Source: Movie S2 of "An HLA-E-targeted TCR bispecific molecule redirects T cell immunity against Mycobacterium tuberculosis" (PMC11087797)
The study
The authors make ImmTAB-inhA, a soluble TCR fused to an anti-CD3 domain. It is designed to bind a peptide of the mycobacterial protein inhA presented by HLA-E on target cells, and to engage CD3 on T cells. They test what it does in cultures of human immune cells with target cells.

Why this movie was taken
It is the control without ImmTAB-inhA, paired with a movie of the same co-culture with it. Live confocal imaging, single panel. Two kinds of human lung epithelial A549 cells are mixed in one well: Ag+ cells, transduced with full-length inhA (red), and Ag– cells, not transduced (yellow). Peripheral blood mononuclear cells (PBMC) from healthy donors are blue. The caption does not explain the occasional green signal or the bright puncta. Images every 30 min, described as over 3 days, starting 7 h after PBMC were added; the file has 125 frames (about 62 h at that interval). No printed clock or scale bar.

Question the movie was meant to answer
Without ImmTAB-inhA, what happens over time to the Ag+ and Ag– cells cultured with PBMC, and do the two differ?

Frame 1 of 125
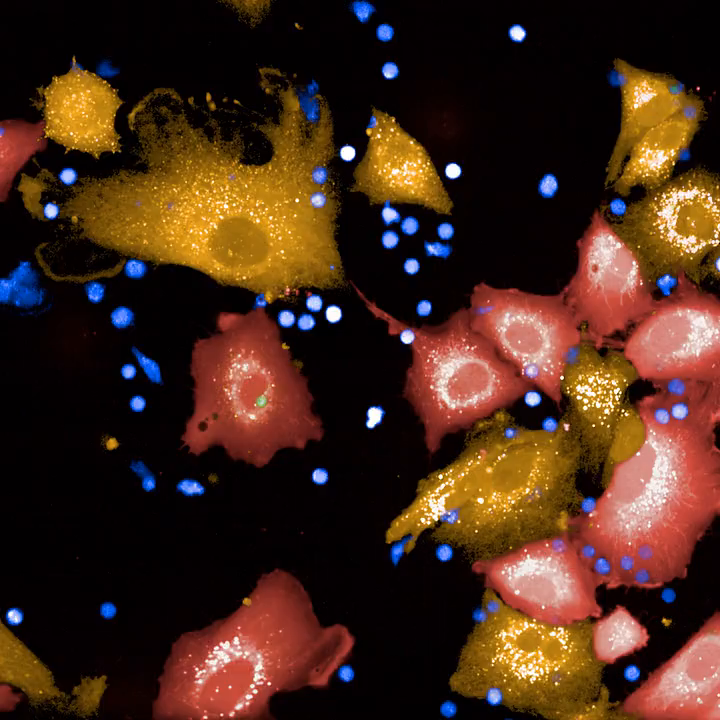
Two versions of a human lung epithelial line share this well, and the question is whether donor immune cells can tell them apart unaided. The Ag+ A549 cells carry full-length inhA, so they could process it and display its peptide on HLA-E; the Ag– cells lack that antigen. The PBMC are a mixture, including T cells, NK cells and monocytes. Few resting T cells from a healthy donor would be expected to recognise this peptide through their own receptors, and the bispecific that would link HLA-E–peptide to CD3 on any T cell is absent. This control therefore reports background killing, from alloreactivity or NK activity, alongside normal epithelial growth.

Seven hours into co-culture, both epithelial populations look healthy: the cells are flat and adherent, with intact nuclei and broad or ruffled edges, and bare substrate remains for them to spread into. Bright vesicle-like puncta ring the nuclei in both types, probably endosomes or lysosomes, so they do not mark antigen. Most PBMC are small, round and dispersed, as resting lymphocytes would be; a few are elongated or irregular, possibly migrating cells or monocytes. Some touch or overlie Ag+ and Ag– cells alike, without large activation-type clusters. One small unexplained signal lies over an Ag+ cell, which remains spread.

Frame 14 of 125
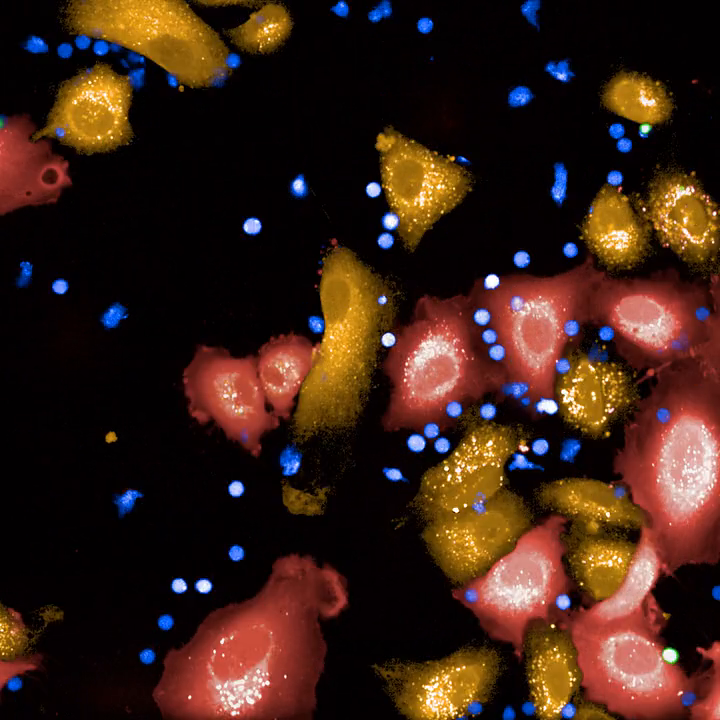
Both epithelial populations are cycling, not dying, with PBMC moving among them. The large Ag– cell draws in its lamella slowly for about 2.5 h, then within 30 min collapses to a compact body on thin retraction fibres, without a clear nuclear outline. That could have passed for early killing, but 30 min later it is two daughters joined by a bridge, probably as cortical tension and an actomyosin ring complete division. The daughters respread and crawl apart, thinning their link. Two Ag– cells in the cluster divide as well, one within the first hour and one about 4.5–5 h in. The isolated Ag+ cell is still flat an hour before this frame, balls up in the next image, and now two small, nucleated daughters lie side by side.

Round lymphocytes gather in the gaps between Ag+ and Ag– cells, then partly disperse, suggesting transient scanning without stable engagement. The unexplained signal now marks a few small, PBMC-sized bodies beside both target types, possibly stressed or dying PBMC; the neighbouring epithelial cells remain intact. So far neither population is selectively lost.

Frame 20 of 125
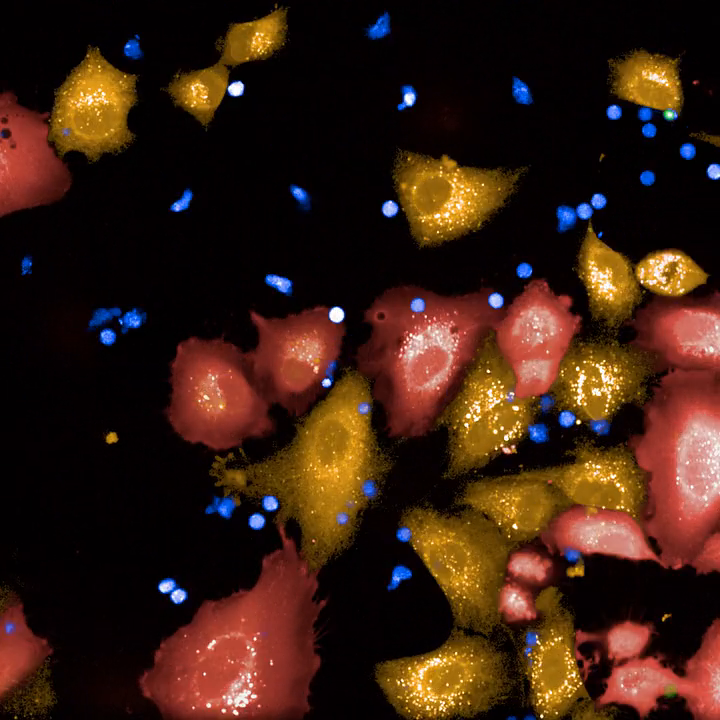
Cell division now dominates among the Ag+ cells, and it can look like injury. One Ag+ cell in the central cluster keeps its spread form for 1.5 h, rounds into a ball within the next 30 min, and by the following image is two daughters, which are respreading. An Ag+ neighbour nearer the lower edge withdraws to a compact body and then becomes two rounded bodies, also probably daughters. The Ag+ cell beside the unexplained signal stays spread for about 2.5 h, then abruptly becomes two small bodies on thin fibres. Division is likeliest, but its rounded stage was missed, so injury remains possible until they respread.

The earlier Ag+ daughters have flattened and enlarged, confirming that division was productive. Ag– cells keep crawling, while one has just become compact, its fate undecided. Lymphocytes leave the gaps without forming lasting clusters, so there is still no selective killing.

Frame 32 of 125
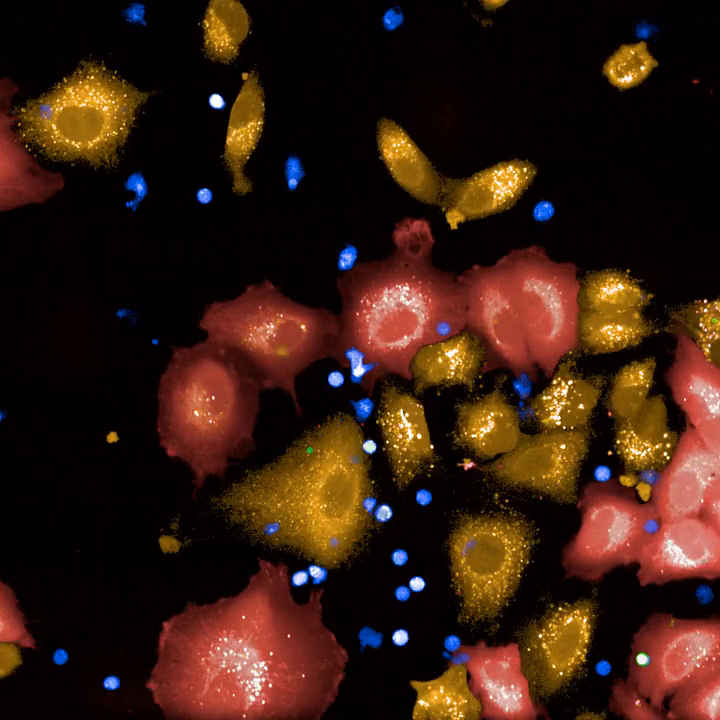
The Ag– cells have now joined the round of division, so both populations are expanding. The compact Ag– cell left in doubt is two bodies within 30 min, so it was in mitosis. The isolated Ag– cell stays spread for about 2 h, then is two daughters an hour later; they elongate and crawl apart but still touch at their trailing ends, perhaps through a remaining midbody link. At least four more Ag– cells in the central cluster become pairs between about 2 and 4.5 h. One first retracts to an angular, compact body, then yields two respreading daughters by the next image, a speed and recovery that fit mitosis rather than lysis.

The doubtful Ag+ pair, beside the unexplained signal, respread within an hour, making division much likelier than injury. The huge Ag+ cell at the margin is flat for 1.5 h, withdraws onto radiating retraction fibres, is a ball 30 min later and then gives way to several small bodies that flatten within an hour, as expected for mitosis.

Lymphocytes linger for hours beside one Ag– cell, which has just become compact after most left; early mitosis or damage remains possible. Elsewhere PBMC form only loose, shifting groups, with no clear loss of either population.

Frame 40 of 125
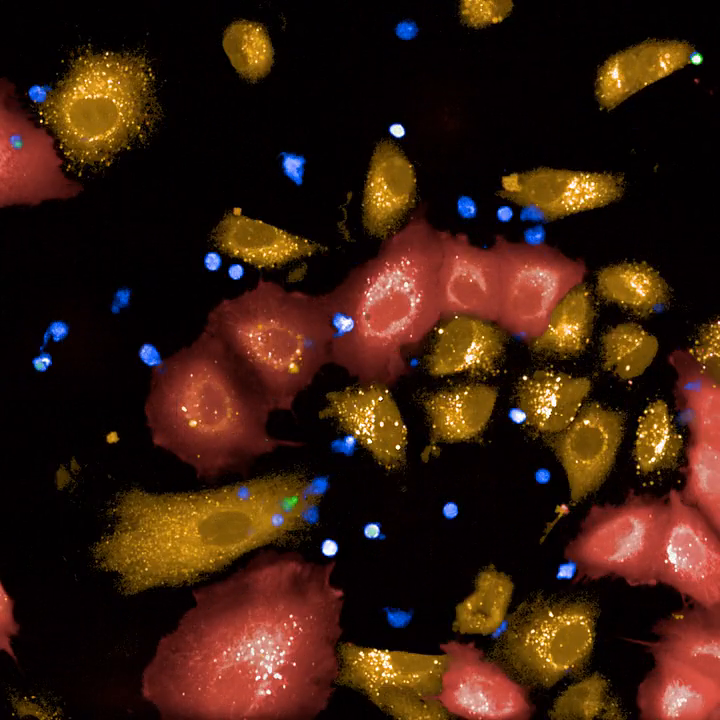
Epithelial growth and migration still dominate, but one Ag– cell now needs watching. It stays spread for about 3.5 h, stretches while a few PBMC touch it, then within 30 min collapses to a folded body with no clear nucleus. Abrupt mitotic rounding could do this, as could loss of adhesion in a dying cell; respreading or division would decide.

Elsewhere Ag– division succeeds: a compact, isolated cell near the edge becomes two daughters within 30 min. They elongate and later lie so close that their border is lost, through contact or perhaps failed separation. The earlier touching pair breaks apart and each crawls away.

The largest Ag– cell repolarises and moves away from the central gap, nucleus intact, although PBMC and the unexplained signal gather at its rear. Ag+ cells remain spread; one withdraws a cup-like ruffle and briefly shows vacuoles, suggesting macropinocytosis. A loose PBMC group disperses within an hour, so there is still no Ag+-selective killing.

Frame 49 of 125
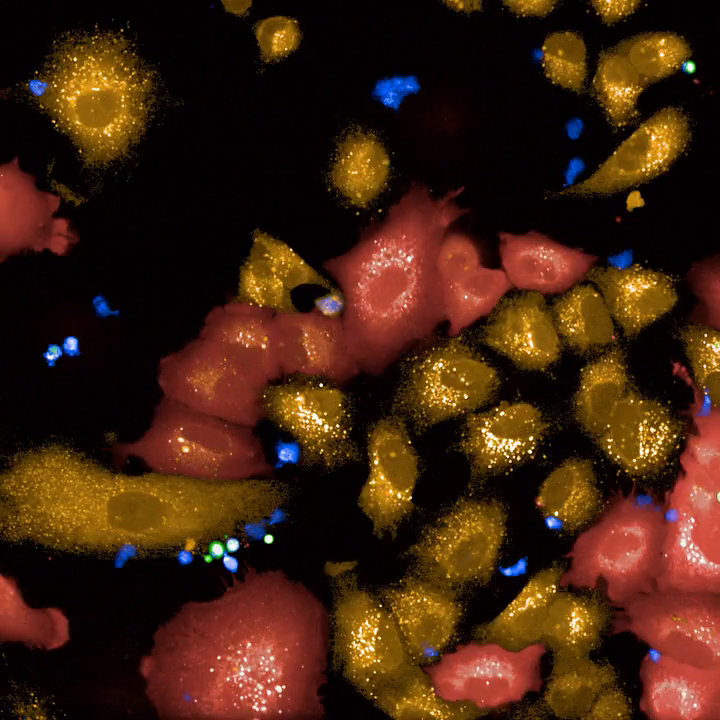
The doubtful Ag– cell was in mitosis, not dying: within 30 min its folded body becomes two daughters, which respread within another hour, so its sudden collapse was probably cortical rounding. Several more Ag– cells divide over these 4.5 h. One beside the Ag+ arc stays spread for about 2.5 h, rounds up, then splits within 30 min, and its progeny are already flat against a PBMC. Ag+ cells keep pace: two neighbours at one end of the arc divide in succession, one in the first 1.5 h and the other about 1.5 h later, and a third at the opposite end splits about 2 h in; all their daughters rejoin the sheet.

The elongated Ag– cell survives prolonged PBMC contact with its nucleus intact. The unexplained signal now marks a few compact, rounded bodies among PBMC between it and the giant Ag+ cell; dying PBMC still seem likeliest, since both neighbours remain spread. PBMC elsewhere stay scattered or form a small clump away from targets. Both populations are gaining cells, with no antigen-selective loss.

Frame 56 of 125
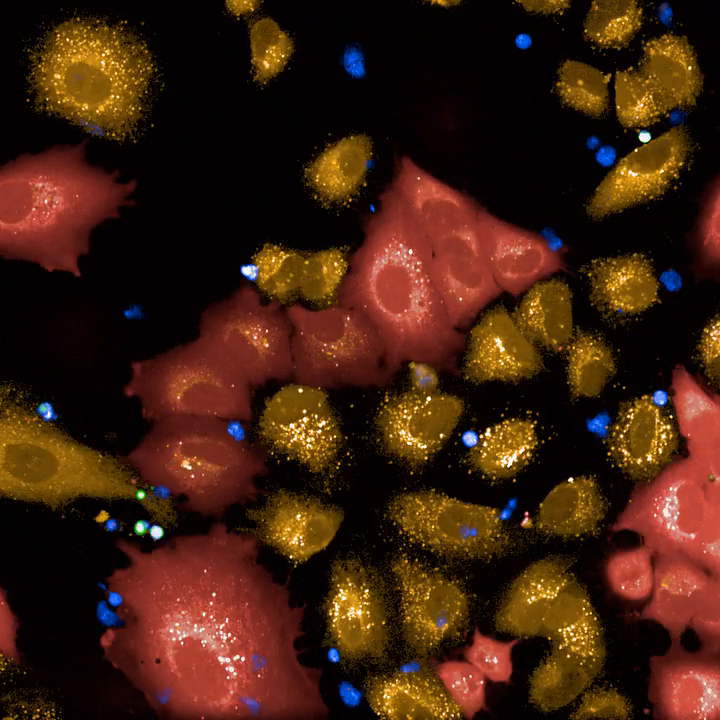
Migration and division still outweigh any injury. The Ag+ cell among the lower Ag– cells stays spread for about 2.5 h, balls up, and within the next 30 min becomes two small bodies on thin retraction fibres, a sequence that fits mitosis better than lysis. In the nearby Ag+ group, one cell becomes two rounded bodies about 2 h in, which flatten 30 min later; another has just rounded, its fate undecided.

The elongated Ag– cell withdraws from the central gap, its rear tapering while its nucleus stays intact. The bodies with the unexplained signal travel several PBMC diameters in the same direction as this rear, largely keeping their arrangement, so they are probably stuck to it and towed. That suits dead or dying PBMC better than motile effectors. The giant Ag+ cell ruffles and spreads toward this gap despite several PBMC on or beside it, and an Ag– cell repolarises and crawls in from the other side.

One pale PBMC appears to pass across the Ag+ arc, leaving those cells intact; its mixed signal might mean a phagocyte carrying Ag– material. Other PBMC contacts stay loose, with no selective Ag+ loss.

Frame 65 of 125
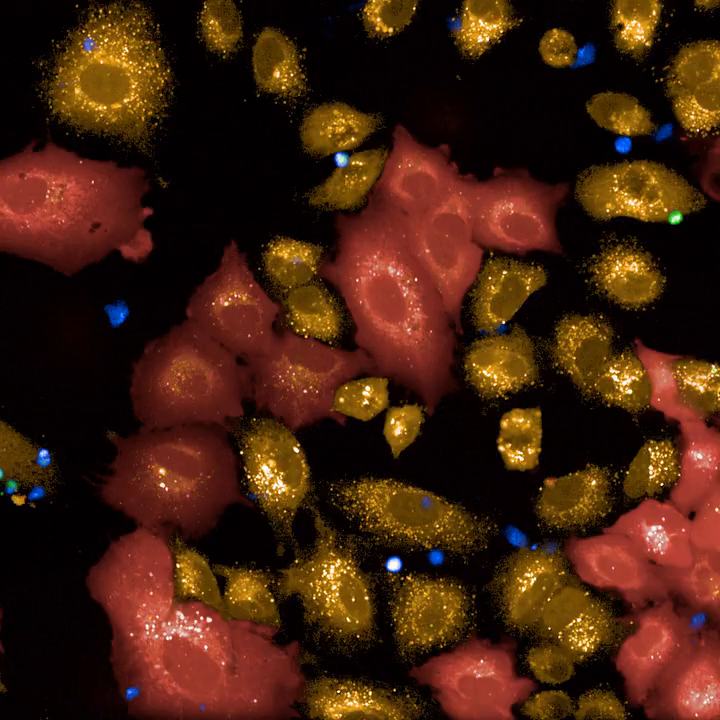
Ag– division sets the pace in this interval. One spread Ag– cell with puncta ringing its nucleus compacts within 30 min and splits in the next, leaving daughters briefly joined by a thin bridge. Another balls up near the giant Ag+ cell and yields two daughters that flatten against it. The cell below the Ag+ arc and the isolated one above it also become pairs, the latter with a PBMC lodged between its daughters. A punctate Ag– neighbour has just gone compact, probably mitotic but undecided, as is a small round Ag– cell touching a PBMC.

The doubtful rounded Ag+ cell is two bodies within 30 min and both respread within about 2 h, so it was dividing. The other Ag+ pair respreads as apparently one cell, perhaps through failed cytokinesis or overlap, which argues against lysis.

The pale PBMC, if it is the same one, travels on to an Ag– cell, fitting a motile phagocyte. The bodies with the unexplained signal continue with the retreating Ag– tail to the edge of the field, as towed remnants would. There is still no selective Ag+ loss.

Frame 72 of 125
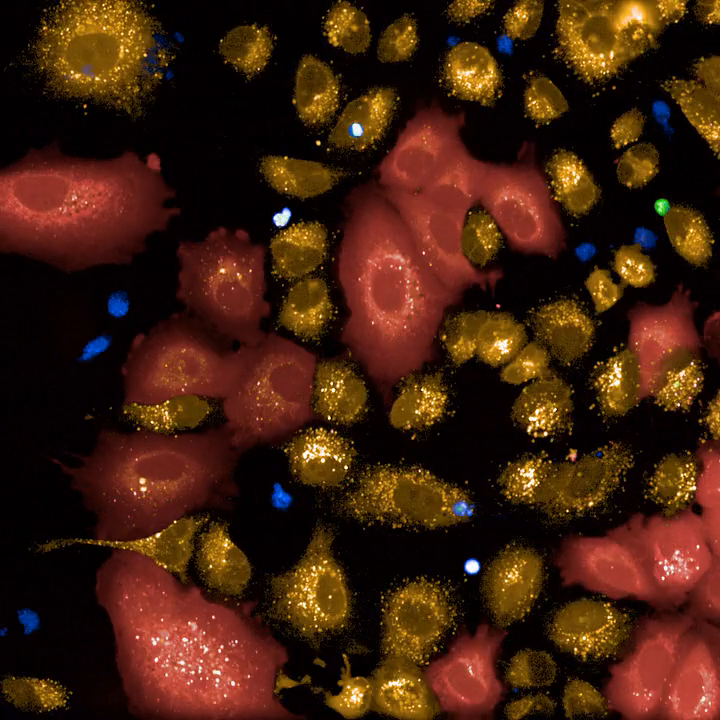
Ag– cells are proliferating fast, and the earlier doubtful shapes prove mitotic: both the compact punctate cell and the small round one touching a PBMC become pairs within 30 min, then respread. Below the Ag+ arc, one Ag– cell balls up with a ring-like outline and splits by the next image; a daughter wedges into a notch between Ag+ cells. Its neighbour and another Ag– cell follow later, the latter with PBMC alongside. The Ag– cell that carried the unexplained signal also divides, and the signal later sits beside one intact daughter, so contact with that body is not lethal.

Ag+ cells divide little here but stay spread, so the shifting ratio reflects unequal growth, not killing. The Ag+ cell at the lower edge scatters its perinuclear puncta and loses its clear nuclear outline, perhaps approaching mitosis. A nearby Ag– cell retracts, leaving fragments and compact bodies; division or injury is undecided. PBMC contacts remain scattered.

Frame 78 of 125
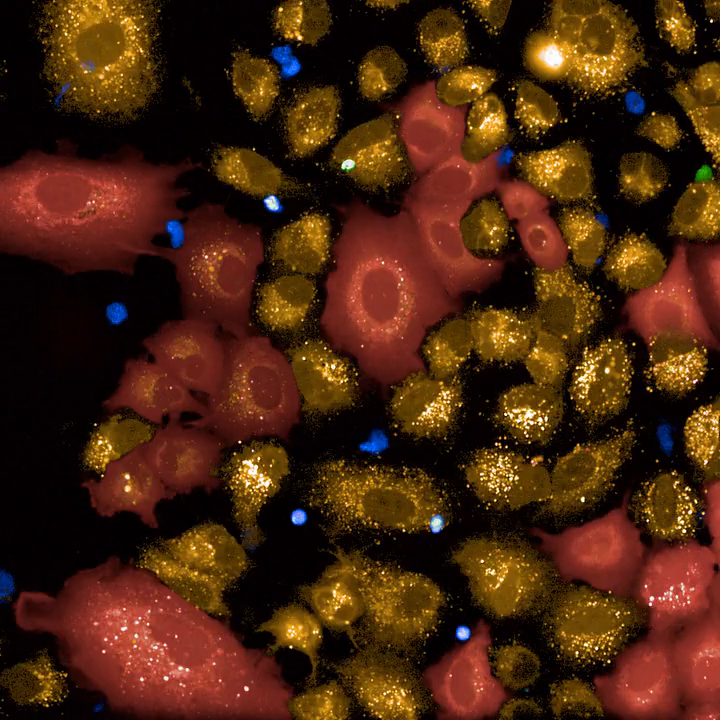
Ag+ division now catches up, so the earlier slow spell was probably chance timing, not lasting restraint. Two neighbours in the Ag+ group stay spread for about 1.5 h, compact within the same 30 min and are pairs by the next image; all four daughters are already respreading and renewing contacts. An Ag+ cell at the end of the arc rounds later and splits within 30 min. Ag– cells match this: one goes from broad oval to compact body to barrel, as expected for anaphase elongation, then becomes two, while another leaves its daughters against the arc.

The large Ag+ cell never rounds; it extends a blunt lobe and its nucleus reappears, weakening the mitosis guess. Intact Ag– cells occupy the site of the doubtful fragments, favouring recovery or division. One bright, rounded Ag– body beside a giant cell persists for hours and may be dying. PBMC remain scattered, and a compact one stays on the elongated Ag– cell without harming it, so there is still no selective Ag+ loss.

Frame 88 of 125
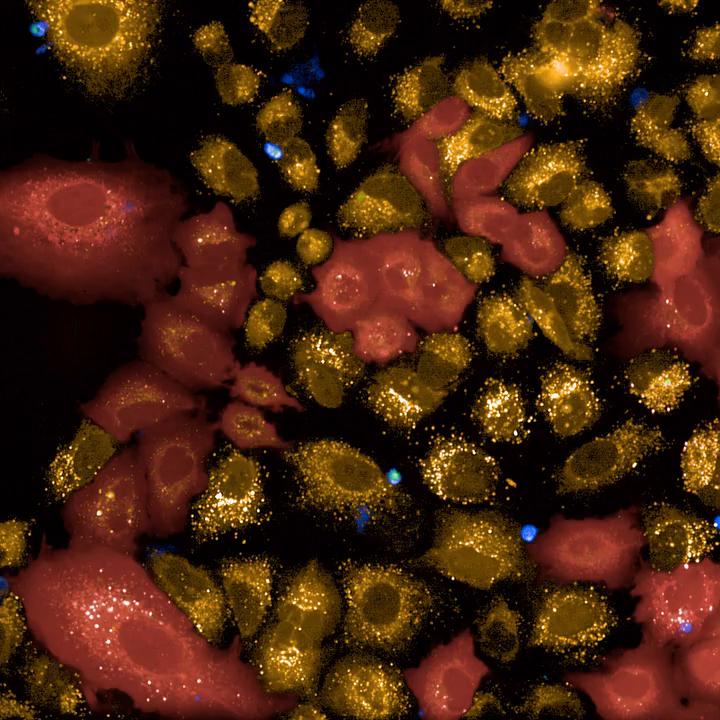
Ag+ cells now divide in a burst, and the most dramatic loss of shape proves proliferative. The large Ag+ cell at the base of the arc stays spread for about 2.5 h, then within an hour is a knot of three or more small bodies, which have respread with nuclei inside. It was probably polyploid and underwent a multipolar mitosis; lysis would not leave spreading progeny. The Ag+ cell at the top of the arc balls up and becomes two, the one beside the giant cell also splits, and another leaves two fibre-tethered bodies, probably daughters not yet respread. Two stacked Ag– neighbours become four small cells.

The lobed lower Ag+ cell withdraws its protrusion, nucleus intact and undivided, weakening the mitosis guess further. A PBMC gaining the unexplained signal stays at the elongated Ag– cell without injuring it, supporting PBMC death over target killing. PBMC remain sparse, with no selective Ag+ loss.

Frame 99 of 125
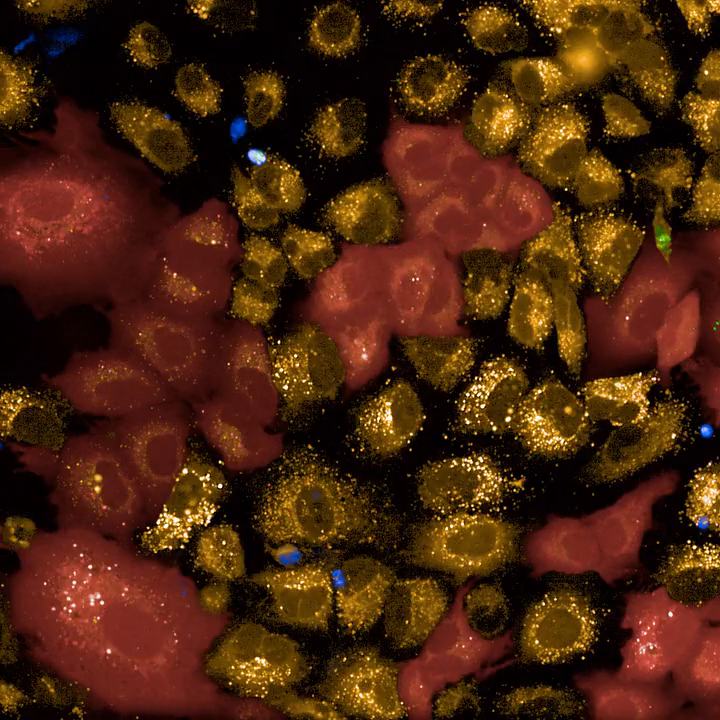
The Ag+ cells are now knitting into continuous epithelial patches, probably through adherens junctions, while still dividing. The arms of the arc close within about 2 h, leaving the enclosed Ag– cell at the outer edge unharmed, and the arc meets the neighbouring Ag+ group. The fibre-tethered Ag+ bodies respread within an hour, confirming they were daughters. An isolated lower Ag+ cell stays spread for 3 h, is a ball 30 min later and a pair within the next 30 min. The cell near the lower edge compacts, becomes two ragged bodies by 3.5 h and respreads, so it very probably divided. At the margin, a compact Ag+ cell gives two small bodies over its large neighbour, which sink from view; hours later a small Ag+ body emerges over the same neighbour and lengthens into a spindle. Whether these are one lineage, and its fate, are open.

A PBMC wedges between Ag– cells for 2 h or more and leaves them intact. The unexplained signal now appears in a spindle-shaped body between an Ag– and an Ag+ cell, so it may not mark only rounded, dying PBMC; a phagocyte carrying debris is possible. Neither population is selectively lost.

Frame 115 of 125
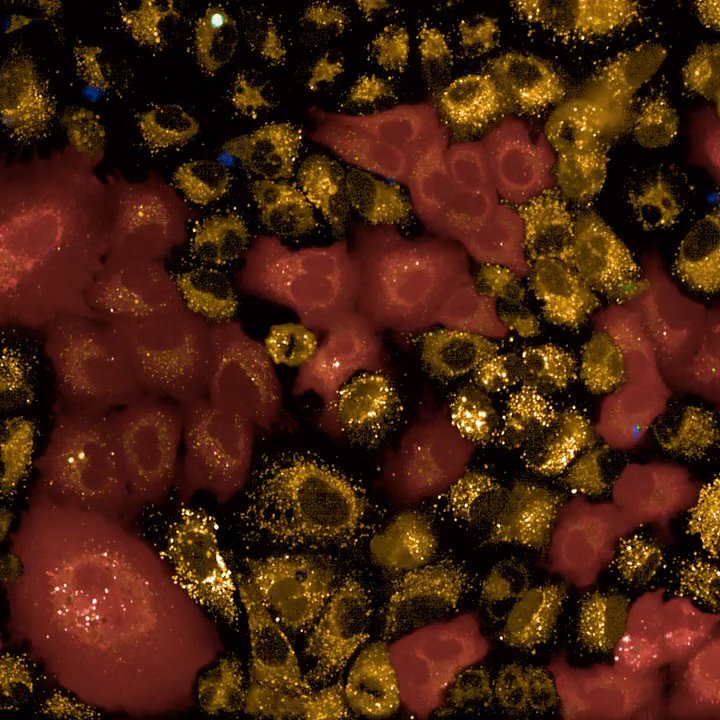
Both populations are now crowding, and Ag+ cells still migrate as well as build sheets. The undecided spindle-shaped Ag+ cell flattens within about 1–1.5 h, so it was not dying. As it does, its large Ag+ neighbour rounds and is probably two bodies 30 min later. One of these seems to enter the Ag– cluster by about 2.5 h, elongates and squeezes through, then spreads on the far side with its nucleus intact. Where it enters, a punctate Ag– cell collapses within 30 min to a bright, irregular body that blurs and disappears within another hour. Displacement above the focal plane, mitosis or death could explain this; one PBMC is nearby but none covers it beforehand.

The left Ag+ sheet closes its gap beneath the giant cell. Both types keep dividing: an Ag+ cell of the lower group rounds and becomes two, as does a ring-like Ag– cell nearby; an Ag– cell beside the arc has just rounded. Ag– cells near the upper edge look small and star-shaped, but their diffuse label has faded around the perinuclear puncta, so thin cytoplasm probably extends unseen into the dark rims.

A PBMC lingers at an Ag+ cell for hours while that cell stays spread. Neither population is selectively lost.

